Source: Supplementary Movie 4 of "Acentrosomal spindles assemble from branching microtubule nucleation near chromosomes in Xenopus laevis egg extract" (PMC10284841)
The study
The authors use cell-free meiotic cytosol from Xenopus laevis eggs, together with purified chromosomes in other experiments and a mathematical model, to ask where, when and how microtubules are made during assembly of spindles without centrosomes.

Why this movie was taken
It is the simpler reference case, used as a starting point for the model. The extract contains RanQ69L, a Ran mutant that cannot hydrolyse GTP, so spindle assembly factors are freed uniformly through the chamber rather than around chromosomes. Vanadate is present to inhibit molecular motors. The extract is in a flow chamber and is imaged close to the coverslip by TIRF microscopy. The extract carries fluorescent tubulin (microtubules) and EB1 (growing plus-ends). The colour key is not stated; from their appearance, red is probably tubulin and green probably EB1. Single panel, field 34 x 22 µm, scale bar 5 µm, 50 frames. No clock is printed and the frame interval is not given.

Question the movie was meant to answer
When assembly factors are available uniformly, where do microtubules appear, and how do their number and arrangement change over time?

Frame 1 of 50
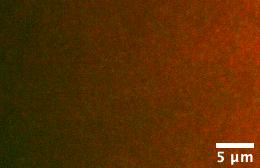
The system is meiotic cytosol from frog eggs, which holds a large pool of soluble tubulin and everything needed to build a spindle, but here has no centrosomes or chromosomes. Normally chromatin-bound RCC1 loads Ran with GTP, and RanGTP pulls importins off assembly factors such as TPX2 close to the chromosomes. Work in this extract has shown that freed TPX2, with augmin and the γ-tubulin ring complex, drives branching nucleation, in which an existing microtubule templates new ones from its side at shallow angles. RanQ69L stays GTP-bound, so it should free these factors everywhere, and vanadate should stop dynein and other motors from sliding or clustering the products. Position and number should therefore mainly reflect nucleation, growth and turnover: either scattered, independent starts, or local autocatalytic networks seeded by rare first microtubules.

At this point the tubulin appears to be almost entirely unpolymerised. The tubulin and EB1 signals are diffuse, with no filaments and no EB1 comets that would mark growing plus-ends. The smooth gradient across the field probably reflects uneven illumination rather than a tubulin gradient. Releasing the factors has thus not yet produced detectable microtubules near the coverslip, though very short seeds, or filaments deeper than TIRF reaches, could be missed.

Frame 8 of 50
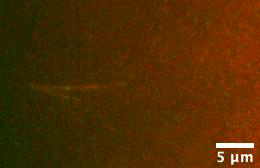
The system has now made its first detectable microtubule, and a second has joined it at a shallow angle, as expected if branching nucleation starts from a rare seed. Nothing filamentous shows until frame 6, when a tubulin line about 9 µm long is already present. By frame 8 it spans about 12 µm, gaining mostly at one end, where faint EB1 suggests a growing plus-end. That growth is too slow to build 9 µm between two frames, so the microtubule probably formed deeper and then settled into the TIRF layer.

In frame 8 the second filament, roughly 6 to 7 µm long, diverges by about 15–20° near the other end and points the same way. This fits a daughter sharing its mother's polarity, with an EB1 spot midway along the mother perhaps marking another. However, the origin of the branch was not seen, and a microtubule landing alongside is possible. The rest of the field remains empty despite uniform RanQ69L, suggesting that starting from scratch is rare.

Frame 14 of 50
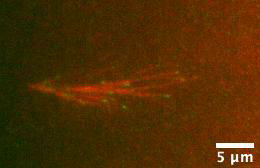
The seed has become an autocatalytic branching network: microtubules already made are templating more, almost all with the same polarity. The rear end stays nearly fixed while the front advances about 1.6 µm per frame, from roughly 12 to 22 µm overall. That steady pace fits plus-end polymerisation rather than sliding, as expected with motors inhibited. Plus-ends in RanQ69L and vanadate extract have been tracked at about 8 µm per minute (PMC6519983), so a frame here probably lasts around 12 seconds.

Number rises faster than length. Two filaments become a narrow fan of overlapping ones, and a few faint EB1 spots become more than a dozen, spread along the fan as well as at its leading tips. New plus-ends are thus appearing behind the front. The EB1 spot midway along the mother moved about 2 µm forward by frame 9, supporting a hidden daughter.

Tubulin builds up most in the older middle-rear region, probably because that lattice has had longest to bind TPX2, augmin and γ-tubulin ring complex, though filaments settling into the TIRF layer could contribute. The surrounding cytosol remains without filaments, so local templating far outpaces independent starts.

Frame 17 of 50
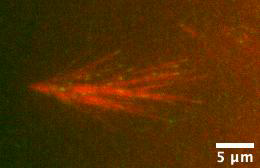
The network is now thickening and widening faster than it lengthens, as expected if each added microtubule becomes a template for more. From a nearly fixed rear, the fan roughly doubles in width, from about 4–5 to 9 µm. By frame 16 a filament appears on its flank at about 25° to the fan's axis, and in frame 17 a faint EB1 signal marks its outer end. Outward-pointing daughters probably widen the fan while preserving polarity.

Tubulin gains most in the older rear and middle bundles, and EB1 spots persist near the rear, so nucleation there has not given way to growth at the front alone. A central filament still advances about 1.6 µm per frame, but the farthest tip reaches about 24 µm in frame 16 and then fades back, through shrinkage or by leaving the TIRF layer.

In frame 17 a separate 2–3 µm filament lies about 4 µm away at another angle, possibly an independent start or one drifting in.

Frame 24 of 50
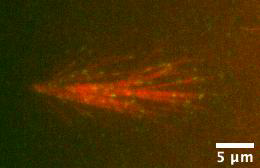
The network has changed from an advancing fan into one whose outline is held by turnover: microtubules keep growing, but losses at the edge now roughly offset gains. At the earlier 1.6 µm per frame, seven frames would have added about 11 µm, yet most of the fan stays within 23–25 µm. One upper front filament reaches about 26 µm in frame 21 and is lost from there by frame 22. The first flank filament lengthens through frame 19, but only a shorter one lies there by frame 21. Filaments also appear on the opposite flank from frame 19, one with EB1 at its outer tip in frame 23. Such replacement suggests catastrophe balanced by renewed branching, although filaments tilting out of the TIRF layer would look similar.

EB1 spots are now more numerous and extend from near the rear to the front, so plus-ends are still being supplied throughout the fan. Tubulin in the fan peaks around frames 20–21 and then dims slightly. The soluble tubulin signal outside the fan has been fading too while diffuse EB1 stays steady, so dye bleaching may account for part of this.

The separate short filament changes its angle between frames 17 and 18 and is gone by frame 19, so it was probably drifting rather than growing in place. A second one, about 4 µm long, lies near the field's edge in frames 18–20 with EB1 at the end facing away from the fan. Another at the edge carries EB1 at its end facing the fan in frames 22–23, so its polarity probably opposes the fan's, favouring an independent origin.

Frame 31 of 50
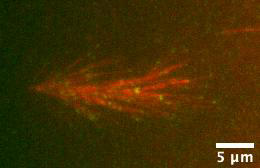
The network loses lattice and then starts to regain it, while growing ends keep being supplied. Tubulin in the fan falls by roughly a fifth from frame 24 to frame 28, mainly in the middle and front, and the core opens into separate strands; nearly half of the loss has returned by frame 31. EB1 spots do not fall with it and are slightly more numerous than in frames 20–24. Branching therefore seems to continue, and the dip more likely reflects a run of catastrophes that shortened or removed microtubules. Bleaching of the oldest lattice would dim the rear most, yet the rearmost 4 µm hardly changes, and soluble tubulin has stopped fading.

Overall length holds near 24 µm and the rear apex does not move. Individual tips still gain and lose ground. The upper front bundle, rich in EB1 in frame 25, sends a filament 4–5 µm farther by frame 28, but this end is back near its starting point in frame 31. In frame 28 a steeper filament with EB1 at its tip also leaves this bundle, then is lost. EB1 spots persist from near the rear to the front, and short filaments splay from the rear at about 30–40°, so new plus-ends still arise there.

The filament at the field's edge disappears in frames 26–27, then one returns by frame 28 and lengthens toward the fan by about 0.7 µm per frame, with EB1 near its leading end in frames 29–30. This strengthens the case for opposing polarity and a separate origin.

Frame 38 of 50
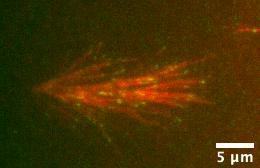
The network is adding polymer and broadening, so branching and growth now outpace loss. Tubulin in the fan rises by about 30% from frame 31, with the largest gains 12–20 µm ahead of the rear apex. EB1 spots are about a fifth more numerous than in frames 25–31 and are spread mostly from 4 to 20 µm ahead of the apex. A dense group stands out 12–18 µm ahead in frame 38, but that region shows no lasting excess over these frames, so plus-ends passing through could explain it. In tracked networks of this kind, first branches start mostly on older lattice near the mother's minus-end and were not seen within about 2 µm of its plus-end (PMC6519983). Many microtubules filling the front bundles were therefore probably begun farther back.

The fan widens from about 8 to 13 µm including its splayed flanks, while its length remains near 24 µm. Rear-flank filaments reach farther out, some at 35–50° with EB1 near their ends, perhaps as successive shallow branches add up their angles. Individual tips still grow: the upper front tip advances about 1.5 µm per frame in frames 35–37, close to the early rate. Limited microtubule lifetimes, rather than stalled polymerisation, therefore probably cap the length.

The filament at the field's edge carries EB1 at its fan-facing end in frames 32–33, then shortens about 2 µm by frame 36 and partly regrows, consistent with dynamic instability.

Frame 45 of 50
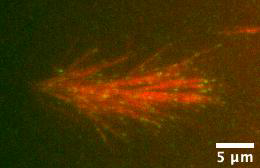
The network keeps adding microtubules, most of all toward its front, although its outline grows only slightly. Tubulin in the fan rises by nearly 30% from frame 38, and EB1 spots are about a third more numerous than in frames 32–38, so branching still outpaces loss. The gain is steepest in the foremost few micrometres, where the tubulin signal nearly doubles, while the densely filled part lengthens only from about 23 to 25 µm. New polymer thus mostly thickens territory the fan already holds. This fits other networks of this kind, in which mean microtubule length levels off (PMC6519983).

Microtubules are also exchanged within the fan. The upper front bundle, dense in frames 39–41, has thinned by frame 45 to a few filaments, one still carrying EB1 at its tip. Meanwhile the two central front bundles become denser, with EB1 spots clustered at their ends, probably because several same-polarity microtubules end there together. A lone lower-front filament tipped by EB1 reaches about 27 µm from the apex in frame 43 and is gone by frame 45.

Filaments on both rear flanks come and go, and those on the lower flank form a denser splay, so templating continues behind the front. The rear apex stays in place, brightening around frame 40 and dimming again.

At the field's edge, EB1 spots lie 1.3–1.8 µm closer to the fan in each frame from 40 to 42, about the speed of the fan's own tips, which strengthens the case for opposing polarity. The filament's brighter base and fainter extension suggest overlapping filaments, possibly a second network beginning to branch.

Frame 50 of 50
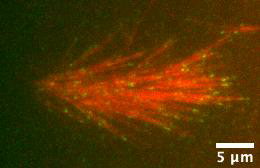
The network is now adding polymer almost as fast as during its first expansion. Tubulin in the fan rises by about 40% in five frames and fills the gaps between strands in the rear and middle, most clearly in frames 49–50. EB1 spots become more numerous through the fan, consistent with more growing plus-ends feeding this rise. The soluble tubulin signal away from the microtubules barely changes, so brighter illumination does not explain it, although a small focus shift could add to the brightening. The rear apex also brightens while staying within about 1 µm of its place; new microtubules probably replaced old ones there.

The fan reaches about 27–28 µm as the lower central bundle's tip advances nearly 3 µm overall. Beside the upper rear flank, a faint filament about 3 µm long stands almost at right angles to the fan's axis in frame 47, with EB1 at its outer end. This is far steeper than a single branch usually makes, so it may be a separate microtubule.

The upper front bundle refills, and a filament from it appears to meet the oppositely directed edge filament by frame 49. The edge filament largely loses its faint extension in frame 46, regrows by frame 47, and shows two EB1 spots in frame 48, supporting multiple microtubules.

Overall, uniform factors yielded one dominant polar network, indicating that existing microtubules, more than factor release alone, determine where new ones form.

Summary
In this egg cytosol, RanQ69L should free assembly factors such as TPX2 everywhere, yet polymer forms mainly where microtubules already exist. No filaments are visible until frame 6, when a single microtubule appears; a second joins it at a shallow angle by frame 8. By frame 14 they have become a narrow fan with more than a dozen EB1 spots, its front advancing about 1.6 µm per frame from a nearly fixed rear. In other work, TPX2, augmin and γ-tubulin ring complex make such daughters with the mother's polarity (PMC6519983), which fits this fan. In a companion movie with chromosomes, control extract builds dense networks while augmin-depleted extract makes almost none.

From about frame 17 the fan thickens and widens more than it lengthens. Most of it stays near 24–25 µm long through frame 45 while individual tips grow and retreat, probably because microtubule lifetimes are limited. Its tubulin signal peaks around frames 20–21, dips by about a quarter to frame 28, then rises steadily to about twice the earlier peak by frame 50. EB1 spots increase even through the dip, so branching probably never stopped. With its flanks the fan reaches about 13 µm wide by frame 38; by frame 50 it is 27–28 µm long and appears to meet an oppositely directed filament.

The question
Microtubules appear first at a rare, isolated site, then almost entirely along existing microtubules, making one polar fan instead of a scattered array. Their number rises from none (frame 1) to one (frame 6), two (frame 8) and many (frames 14–24). Judged by EB1 spots, it keeps rising to frame 50, while total polymer dips once on the way. New plus-ends persist from rear to front, and flank filaments splay at increasing angles.

The movie answers the question partly. Frames 6–24 show location and arrangement clearly, but overlapping filaments prevent exact counting, the branch points themselves were not resolved, and TIRF misses deeper microtubules. Tubulin dye also seems to bleach early on. One small field with no frame interval gives neither rates per minute nor a general seeding frequency.

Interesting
1. The rear apex stays within about 1 µm of its place from frame 8 to frame 50, dimming and rebrightening. Minus-ends may be held by stable caps or surface attachment while new microtubules replace old ones. I am moderately sure of the replacement, since bleaching and focus contribute. Photobleaching a mark at the apex and imaging labelled γ-tubulin would test it.

2. Tubulin falls between frames 21 and 28 while EB1 spots do not. Catastrophes may have shortened many microtubules at once while branching continued supplying growing ends. My confidence is moderate: bleaching could contribute, but the rear hardly dims after frame 24 and soluble tubulin levels off at about that time. Tracking EB1 spots and shrinking ends at higher frame rate would separate changed lifetimes from changed nucleation.

3. A filament with EB1 at its fan-facing end appears to meet the fan by frame 49. Independently seeded networks may thus form antiparallel overlaps without motor activity. Opposing polarity is likely, but physical contact is uncertain. Three-dimensional imaging and labelled PRC1, a crosslinker that prefers antiparallel overlaps, would test this.

